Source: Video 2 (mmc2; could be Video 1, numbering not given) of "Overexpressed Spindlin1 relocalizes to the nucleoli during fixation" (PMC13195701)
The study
The authors ask whether chemical fixation influences where the histone reader protein Spindlin1 (SPIN1) appears to be in cultured cells. They image fluorescently tagged SPIN1, or the tag alone, in live cells and during or after fixation.

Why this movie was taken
It belongs to a pair filmed while fixative was added, one with SPIN1-mCherry and one with free mCherry. The frames carry no construct label; the signal pattern indicates this is free mCherry, the tag-only comparison. Human MCF7 cells were transiently transfected, so not every cell expresses it. Hoechst 33342 labels DNA. Left: mCherry, grey. Middle: Hoechst, grey. Right: merge, mCherry red and Hoechst blue. Confocal imaging, 63x objective. Warmed formaldehyde fixative was pipetted into the well during recording (final 2%). The printed clock runs from -11 s to 300 s; zero is presumably the authors' estimated start of fixation. Scale bar probably 10 µm, as in the related figure; not stated for the video.

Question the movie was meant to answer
Do the intensity and distribution of free mCherry within the cell change during fixation, and if so how, where and when?

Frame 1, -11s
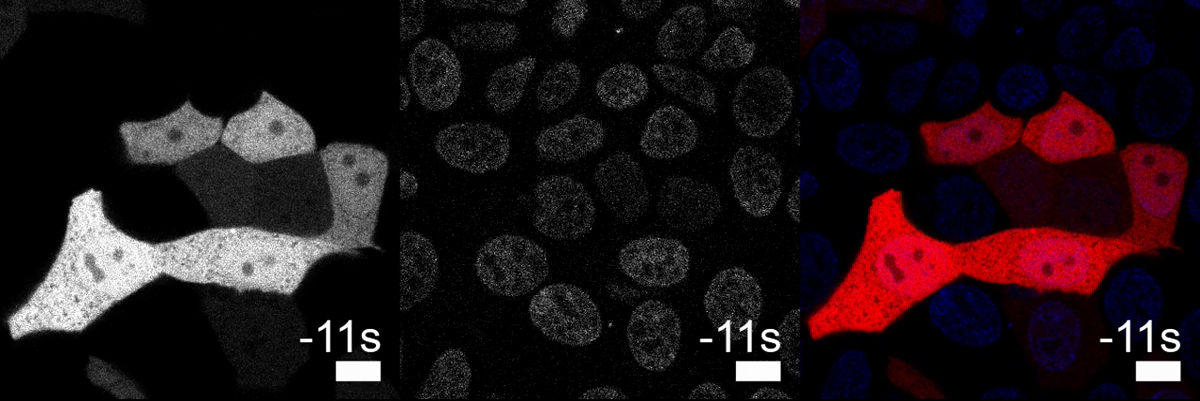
These MCF7 breast cancer cells are still unfixed, and the red protein inside them behaves as a freely diffusing tracer. Free mCherry is a monomer of about 27 kDa with no known binding partner here; proteins this small are known to pass nuclear pores passively, so it should equilibrate between cytosol and nucleus within minutes. The cells fit that: mCherry fills cytoplasm and nucleoplasm to nearly the same level, so nuclear outlines hardly show without Hoechst. It is depleted in the round or lobed nucleoli, whose dense RNA-protein content probably leaves it less room, and in small cytoplasmic spots, probably vesicles or other organelles that exclude it. This even filling is why I accept the tag-only identity.

Expression differs widely between neighbours, as expected from transient transfection: two joined cells are very bright, others faint, and many Hoechst-stained nuclei belong to cells with no detectable mCherry. The nuclei are oval with interphase-like chromatin, and mCherry stops sharply at intact cell edges.

Formaldehyde will enter and crosslink proteins, mainly through amines. The test is whether it traps mCherry in place, or whether the tracer dims, leaks out or shifts between compartments first. In the brightest cells, near-saturated signal could hide modest changes.

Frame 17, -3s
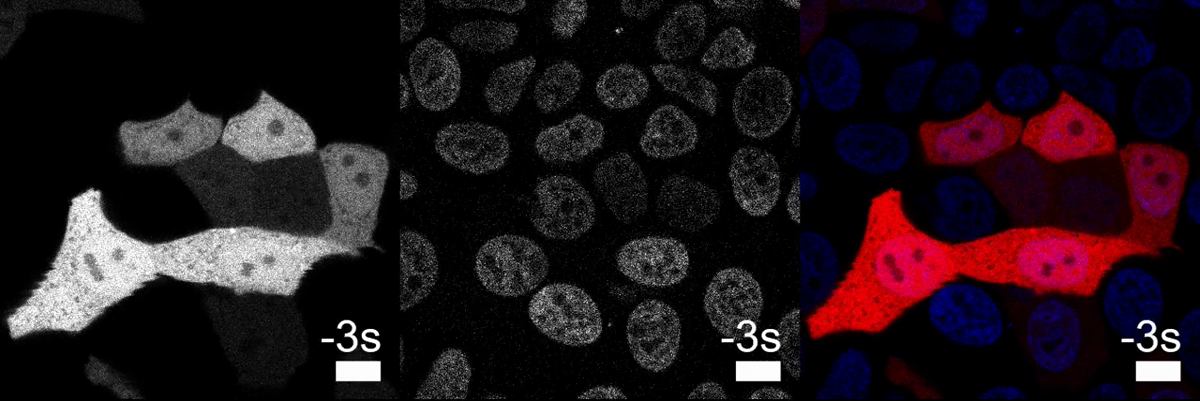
The nuclei have begun to change, probably because the first fixative is already reaching the cells, while mCherry still fills cytoplasm and nucleus alike. Between -7 and -3 s Hoechst brightens about 1.5-fold, in non-expressing cells too. The gain is graded, from roughly 1.3-fold in the upper nuclei to 1.7-fold or more in the lowest. Because a confocal image is built line by line, this gradient fits a rise that started during this very scan and caught the later-scanned nuclei further along. DNA content cannot rise in seconds, so dye entry, blocked dye efflux or altered dye fluorescence are likelier; a focal shift alone would hardly brighten every nucleus.

The bright cells gain fine teeth along parallel flanks in one band of scan lines. Vibration from pipetting probably distorts these lines; true edge retraction is less likely. The bright pair has hardly dimmed (about 1%), so nothing yet shows mCherry loss.

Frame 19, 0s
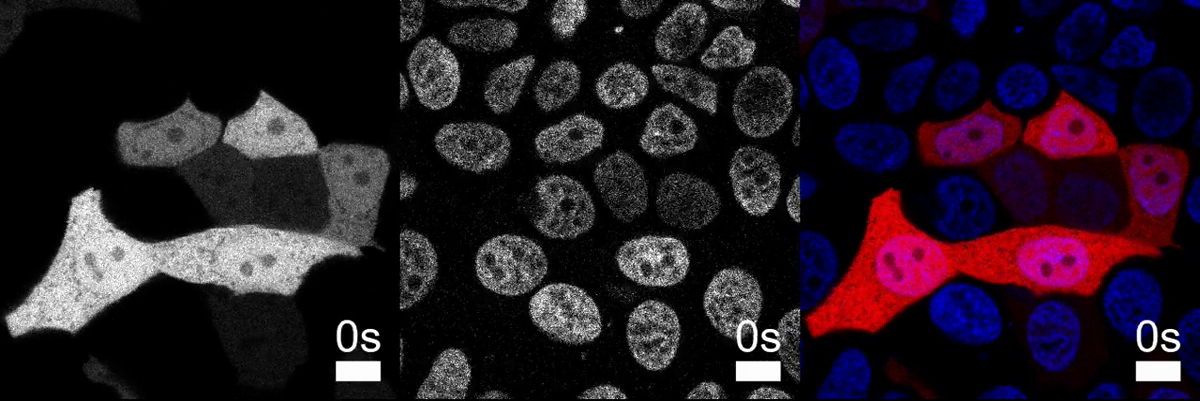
The nuclei respond strongly as fixation nominally begins: Hoechst is now about three times its starting level, doubling since -3 s, in expressing and non-expressing cells alike. The companion SPIN1-mCherry movie shows the same rise at the same clock time, so addition of the fixative is a much better explanation than a focal shift. Formaldehyde may let in more dye, stop cells pumping it out or change its fluorescence; the frames cannot choose between these. Nucleoli stand out better as dye-poor holes partly because the surrounding DNA signal has risen.

Free mCherry still fills nucleus and cytoplasm almost equally and the cells keep their outlines. The brightest pair has lost only about 4%, but two moderate expressors have lost 11-16%, so dimming has probably started. The toothed margins of -3 s are smooth again, which fits a brief disturbance. Some nucleolar outlines in the bright cells change shape, so the section has probably also shifted a little. Crosslinking itself cannot be seen.

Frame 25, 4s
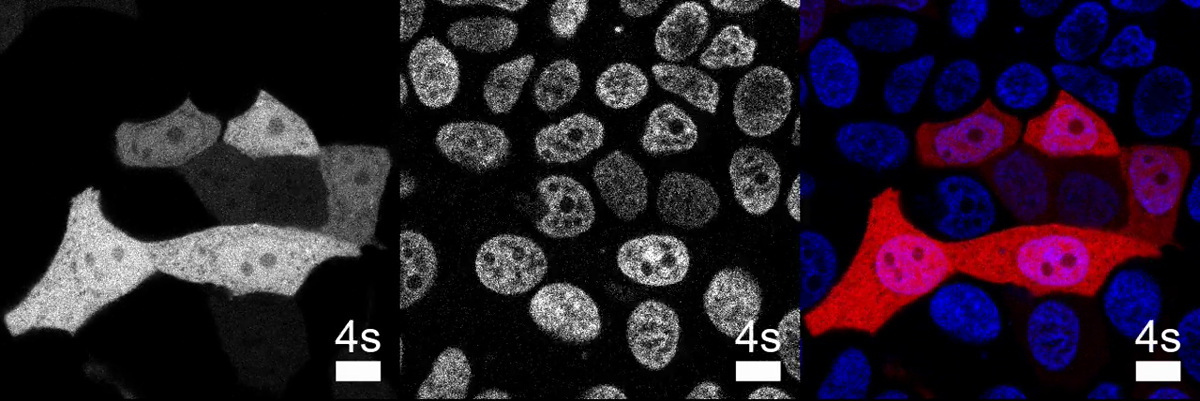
The cells are losing mCherry signal 4 s into nominal fixation while their nuclei keep gaining Hoechst. The bright pair is down to about 90% of its starting mCherry and two moderate expressors to about 80%, although the bright cell above the pair has not yet dimmed. Nucleus and cytoplasm fall together, so export from one compartment is unlikely; an early fixative effect on the fluorophore or leakage could do this. Hoechst has reached nearly four times its starting level, continuing the rise in all nuclei.

Nucleolar detail changes too. In the left bright cell the lower lobe of the mCherry-depleted nucleolus fades, while in the non-expressing cell just above the pair the Hoechst-poor nucleolar holes become clearer. The section probably still drifts through the nuclei. Nucleoli in several expressing cells also look slightly less dark in mCherry relative to nucleoplasm than before fixative, but focal drift prevents me from reading that as entry of the tracer yet.

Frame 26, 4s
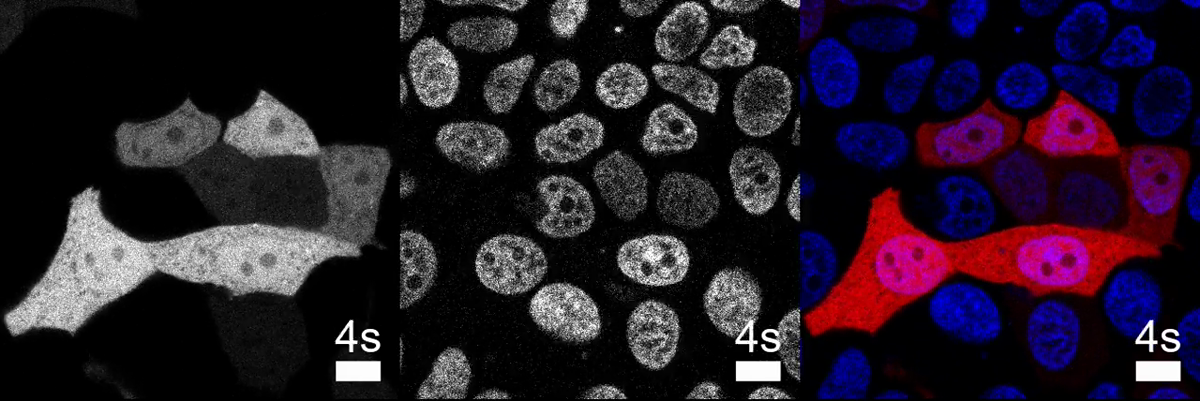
The cells show no new behaviour here: the clock still reads 4 s, and even the grainy noise in the mCherry and Hoechst signals looks the same, so this is almost certainly the same scan shown again. No new biological time has been sampled, so the lack of change is not evidence that formaldehyde has already immobilised mCherry or halted the cells.

The state at 4 s therefore stands as described: mCherry fills nucleus and cytoplasm about equally and remains depleted in nucleoli, with no visible leakage from the expressing cells. Even a later scan with the same even pattern could not by itself separate freely diffusing mCherry from crosslinked mCherry, because exchange between compartments at equilibrium leaves the average distribution unchanged. Only a net loss or shift would show up.

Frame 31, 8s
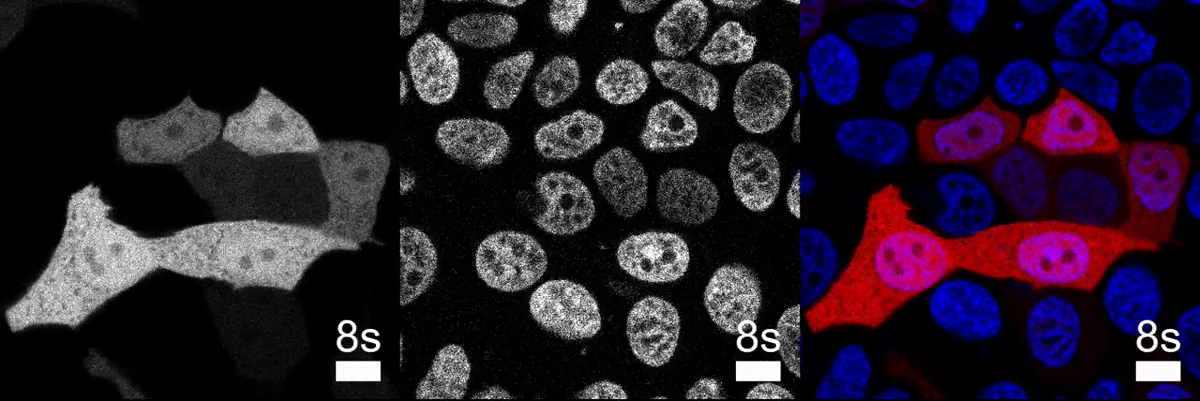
The cells go on dimming in mCherry at 8 s, in nucleus and cytoplasm together: the bright pair retains about 84% of its starting signal and two moderate expressors about 75%. Matching losses in both compartments fit a whole-cell change better than export from one; a fixative effect on the fluorophore or leakage could explain it, and scanning alone had removed almost nothing before the fixative arrived.

Hoechst is still climbing, now about 4.5 times its starting level, so its gain follows the fixative rather than focus. The nuclei keep their shapes, so this is not gross chromatin condensation.

The whole field is also jolted sideways by roughly 1 µm, presumably by the pipetting, and the section probably lies closer to the dish, since a flat cell process near the lower edge appears more fully. The left bright cell's ragged projections beside its upper tip appear in this disturbed scan, so scan distortion is a likelier cause than retraction fibres. The thin mCherry-poor line beside the right cell's nucleus is probably an envelope fold or adjacent membranes.

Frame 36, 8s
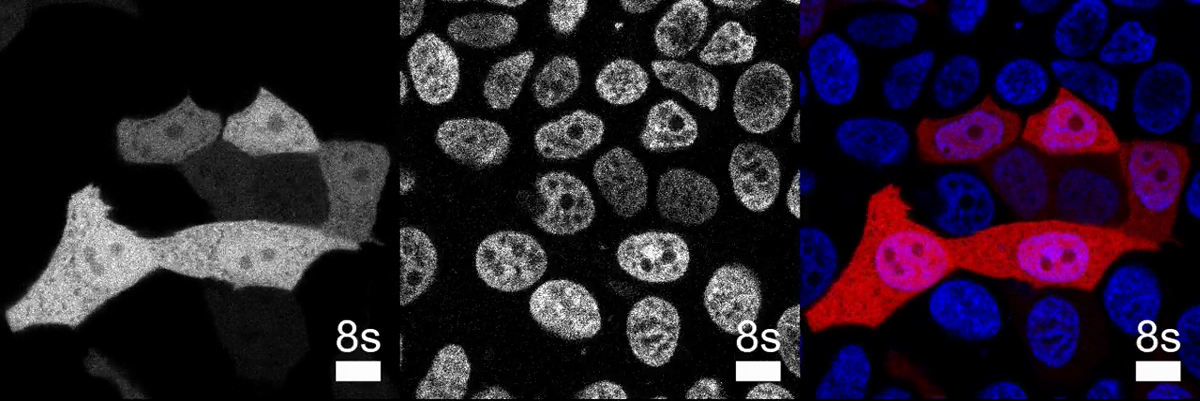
The cells show no new response here: the clock stays at 8 s, and the grain of both the mCherry and Hoechst signals is unchanged, so this is almost certainly the same scan held on screen. No further fixation time has been sampled, and the stillness says nothing about whether formaldehyde has begun to immobilise mCherry.

The 8 s state therefore stands: mCherry occupies nucleus and cytoplasm at similar levels, nucleoli still exclude part of it, and the expressing cells keep continuous outlines. The mCherry-free surroundings stay dark, but that cannot rule out a slow leak, because protein escaping into the large volume of medium would probably be diluted below detection. Leakage would have to be judged from loss inside the cells in later scans, ideally across both bright and moderate expressors.

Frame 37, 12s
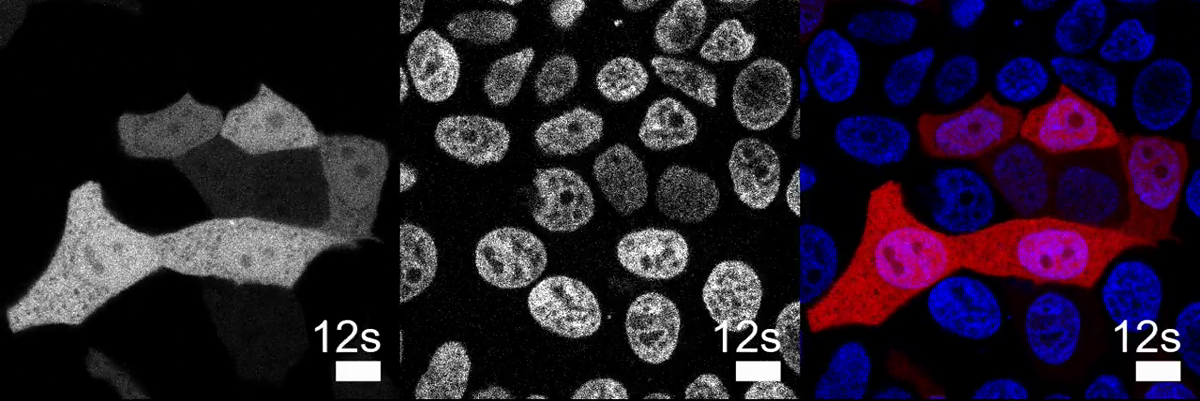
Free mCherry keeps dimming in both compartments at 12 s, with no clear trapping in either. The bright pair retains about 80% of its starting signal, the bright cell above it 88% and two moderate expressors about 70%. Hoechst, by contrast, has levelled off at about 4.5 times its starting level, so the nuclear dye response ran its course within roughly 15 s. A simple loss of focus would not lower one signal while the other holds.

Nucleoli now contrast less with the nucleoplasm in mCherry: in five expressing cells their relative signal has gone from about 0.5-0.6 to about 0.7. Part of this may be depth, because the section has probably moved closer to the dish; the flat process at the lower edge is fuller and the right bright cell's nucleolar holes are smaller in Hoechst.

The ragged projections at the left cell's tip are gone after one scan, so retraction fibres are unlikely. The field has shifted about 1.5 µm since 4 s and then settles; the main cell outlines hold.

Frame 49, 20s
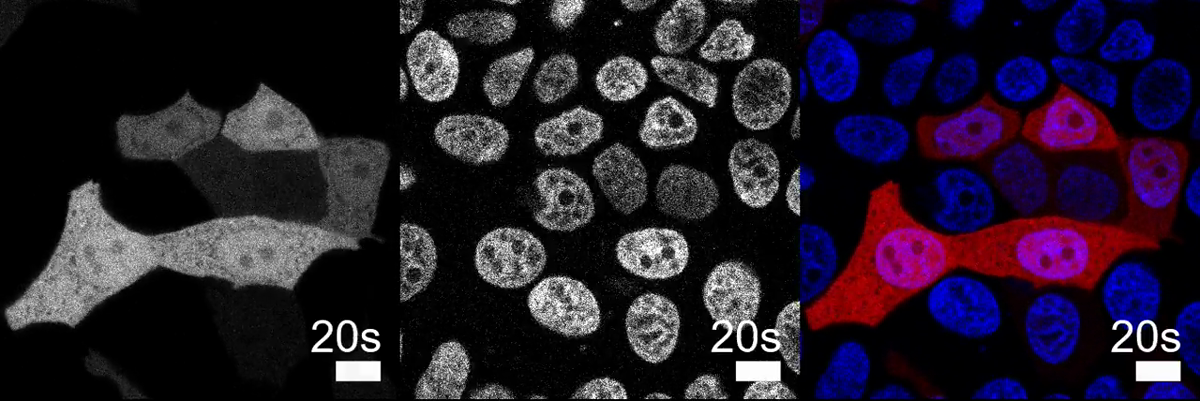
The cells show the first hint of uneven mCherry between compartments. From 12 to 16 s the bright pair only dims slightly, with nucleus and cytoplasm still matched. By 20 s the right bright cell's nucleus stands out as a paler oval against darker, more mottled cytoplasm, and the moderate expressor at the upper left also shows its nuclear outline, with dark cytoplasmic spots.

Cytoplasmic mCherry may be falling faster than nuclear mCherry, as expected if fixative makes the plasma membrane leaky while the nuclear envelope slows exit. Net nuclear import is less likely, since neither nucleus clearly brightens.

The optical section has probably moved as well: the left cell's elongated nucleolus becomes smaller round bodies, the right cell's two nucleoli become nearly equal, and its thin far process reappears. A plane richer in organelles would also darken cytoplasm. If this is leakage, the contrast should persist and grow; if focus, it should reverse.

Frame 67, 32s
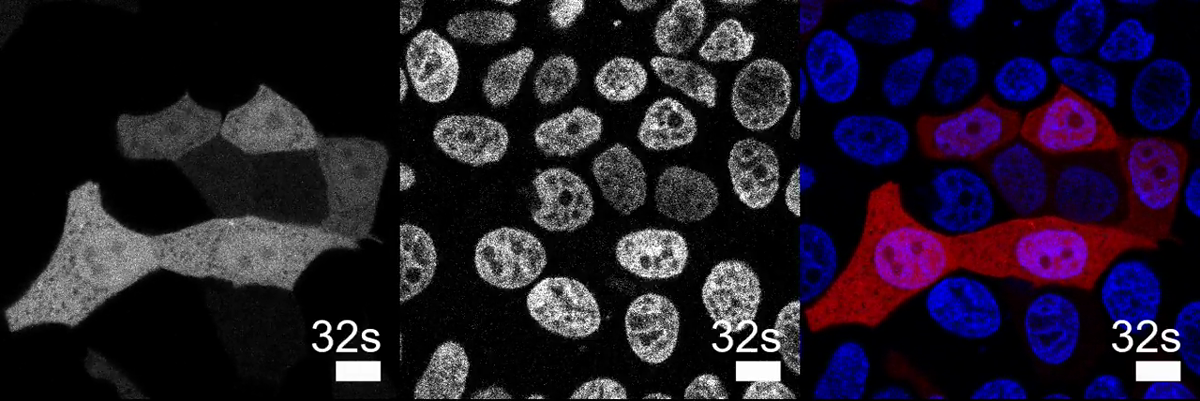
The cells keep dimming in mCherry between 20 and 32 s, in the bright pair, the bright cell above it and the moderate expressors, and in nucleus as well as cytoplasm. Hoechst does not fall in parallel, so a simple loss of focus is a poor explanation. Leakage, bleaching or a fixative effect on the fluorophore all remain possible, and the intact outlines do not exclude small membrane leaks.

The right bright cell's nucleus stays paler than its mottled cytoplasm, so the 20 s contrast was not a one-scan fluctuation. It has not clearly grown, however, so preferential cytoplasmic loss is only weakly supported. Dark cytoplasmic spots also become more distinct in the left bright cell, perhaps organelles that exclude mCherry or swell.

Nucleoli now contrast less in mCherry across several cells, although their Hoechst-poor holes remain clear. Fixation may be reducing nucleolar exclusion, but lower signal and a residual focal shift could also soften them.

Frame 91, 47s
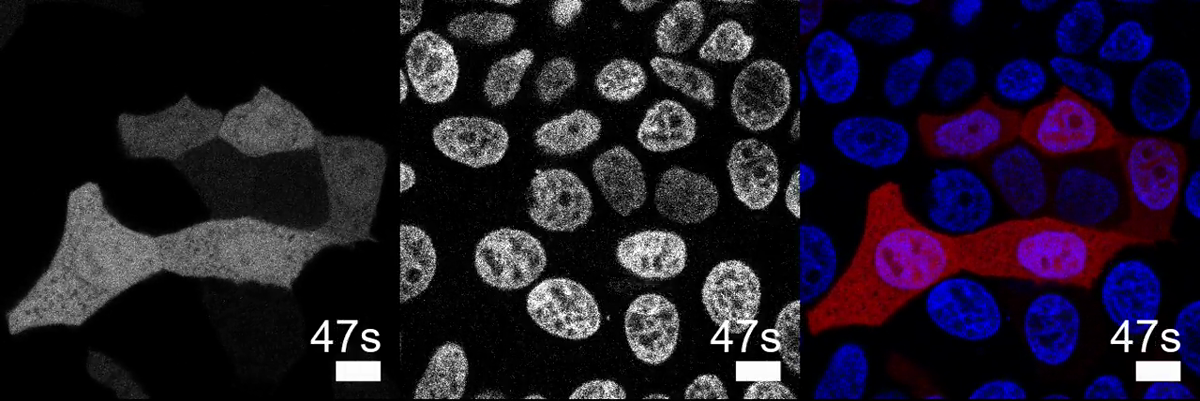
The cells keep losing mCherry signal in nucleus and cytoplasm, with the bright pair now at about 57% of its start and moderate expressors at 50-53%. Cells of very different expression fall by similar fractions, so the process scales with the amount of tracer. Slow leakage or a fixative effect on mCherry could each do this; cell outlines hold.

The section seems to lie closer to the dish between 40 and 47 s. The non-expressing nucleus above the pair shows a shallower notch and smaller Hoechst-poor holes, nucleoli shrink or soften in neighbours, and the flat process at the lower edge widens. Nucleoli are therefore probably being cut near their edges, not dissolving.

Despite that shift, the right bright cell's nucleus stays slightly paler than its mottled cytoplasm: the ratio has crept up from about 1.08 before fixative to 1.12 at 32 s and 1.15 now. This small gain would fit modest extra loss from the cytoplasm or more mCherry-excluding organelles in the section. The left bright cell shows hardly any such change, so it is not a general redistribution.

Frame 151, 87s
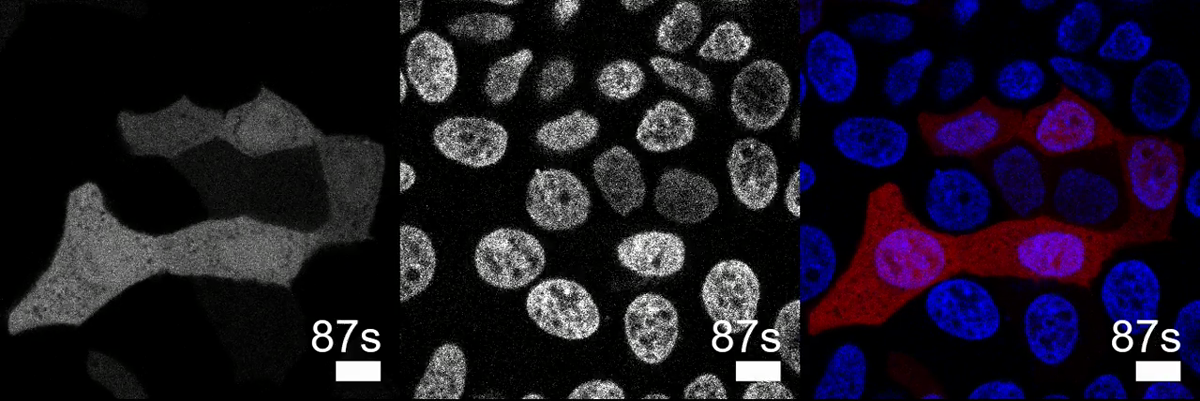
The cells reach about half of their starting mCherry by 87 s, 49-50% in the bright pair and 43-47% in the moderate expressors. The loss is slowing sharply: the pair falls by about 5 points from 47 to 67 s and only 2-3 more by 87 s. Hoechst shows no matching decline. Similar relative losses at all expression levels would fit fixative-altered fluorescence; leakage of a constant fraction could look the same. The main cell outlines hold, so nothing suggests gross rupture, and the tracer has not moved into either compartment on a large scale.

Nucleoli still exclude mCherry, but less than before. Where the section cuts them well, between 59 and 79 s, they reappear as dark bodies in the left bright cell and the moderate expressor at the right, yet at about 0.7-0.8 of the nucleoplasm instead of 0.5-0.6. This supports a partial loss of nucleolar exclusion. They soften again at 87 s as the right bright cell's Hoechst-poor holes shrink, so changing depth adds to the effect. Crosslinking may be advancing, but an average distribution cannot show whether mCherry is immobilised.

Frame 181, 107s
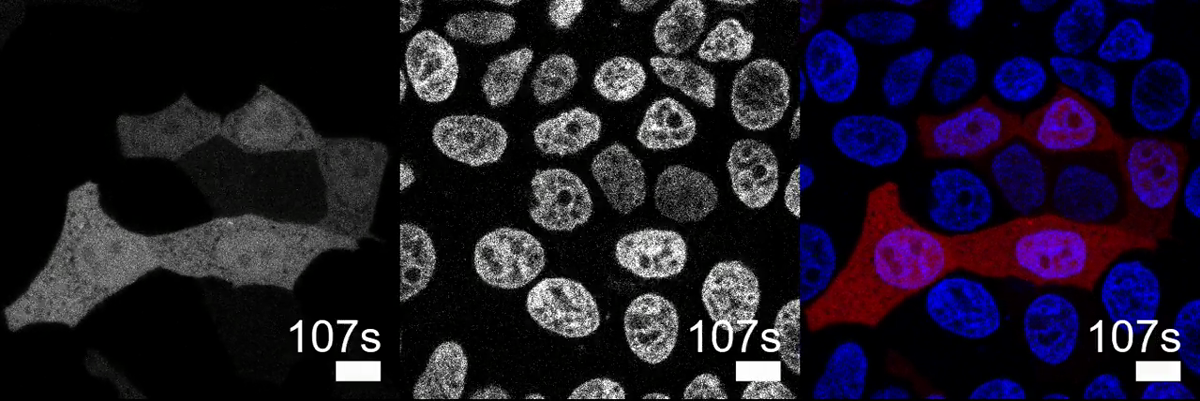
The cells have stopped dimming: from 87 to 107 s mCherry stays near half of its starting level in both compartments and at every expression level. The optical section is returning toward mid-nucleus. Hoechst-poor nucleolar holes open or sharpen in expressing and non-expressing cells alike, the non-expressing nucleus above the pair regains its notch, and the flat process at the lower edge narrows. Nucleoli were therefore not dissolving at 47 or 87 s.

The right bright cell's nucleus remains paler than its mottled cytoplasm, at a ratio of about 1.17 from 87 to 107 s. It did not change as the section moved, so depth alone does not easily explain it; modest extra loss from the cytoplasm during the dimming remains possible. The ratio is no longer growing, which fits the end of the loss.

The nucleoli of the moderate expressors are still mCherry-poor, at about 0.7 of the nucleoplasm. The preserved shapes and the halted loss fit advancing fixation, but do not show that mCherry is crosslinked.

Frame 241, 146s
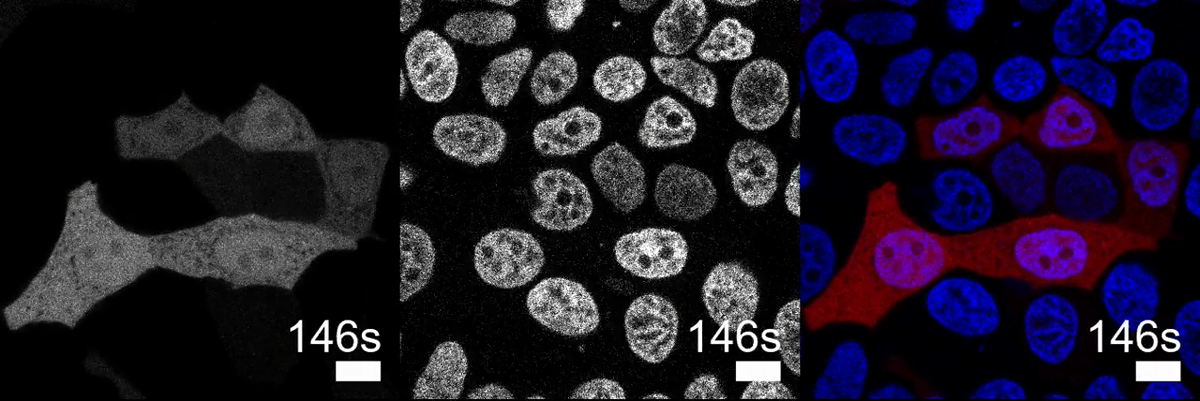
The cells now hold a nearly constant state, with mCherry level at about half its starting signal and no measurable loss from 107 to 146 s. Scanning continues, yet the signal does not fall, so ordinary bleaching adds little and is a poor explanation for the earlier dimming. In the right bright cell the nucleoli sharpen into two Hoechst-poor bodies by 111 s, the last step of the focal return, and then barely change to 146 s. The lower neighbour's nucleus keeps its Hoechst-poor streaks, perhaps envelope folds or gaps between chromatin regions.

With the section steadier, the right cell's nucleus stays paler than its mottled cytoplasm at a ratio of about 1.18, without growing, so there is no continuing selective loss from the cytoplasm.

Nucleoli are again cut as cleanly as before fixative, but mCherry in them stands at about 0.7-0.8 of the nucleoplasm across five cells, against 0.5-0.6 at -11 s. Fixation has probably weakened nucleolar exclusion, or nucleolar mCherry has dimmed less. Stable structures fit crosslinking, but live interphase nuclei could also look unchanged for some 30 s.

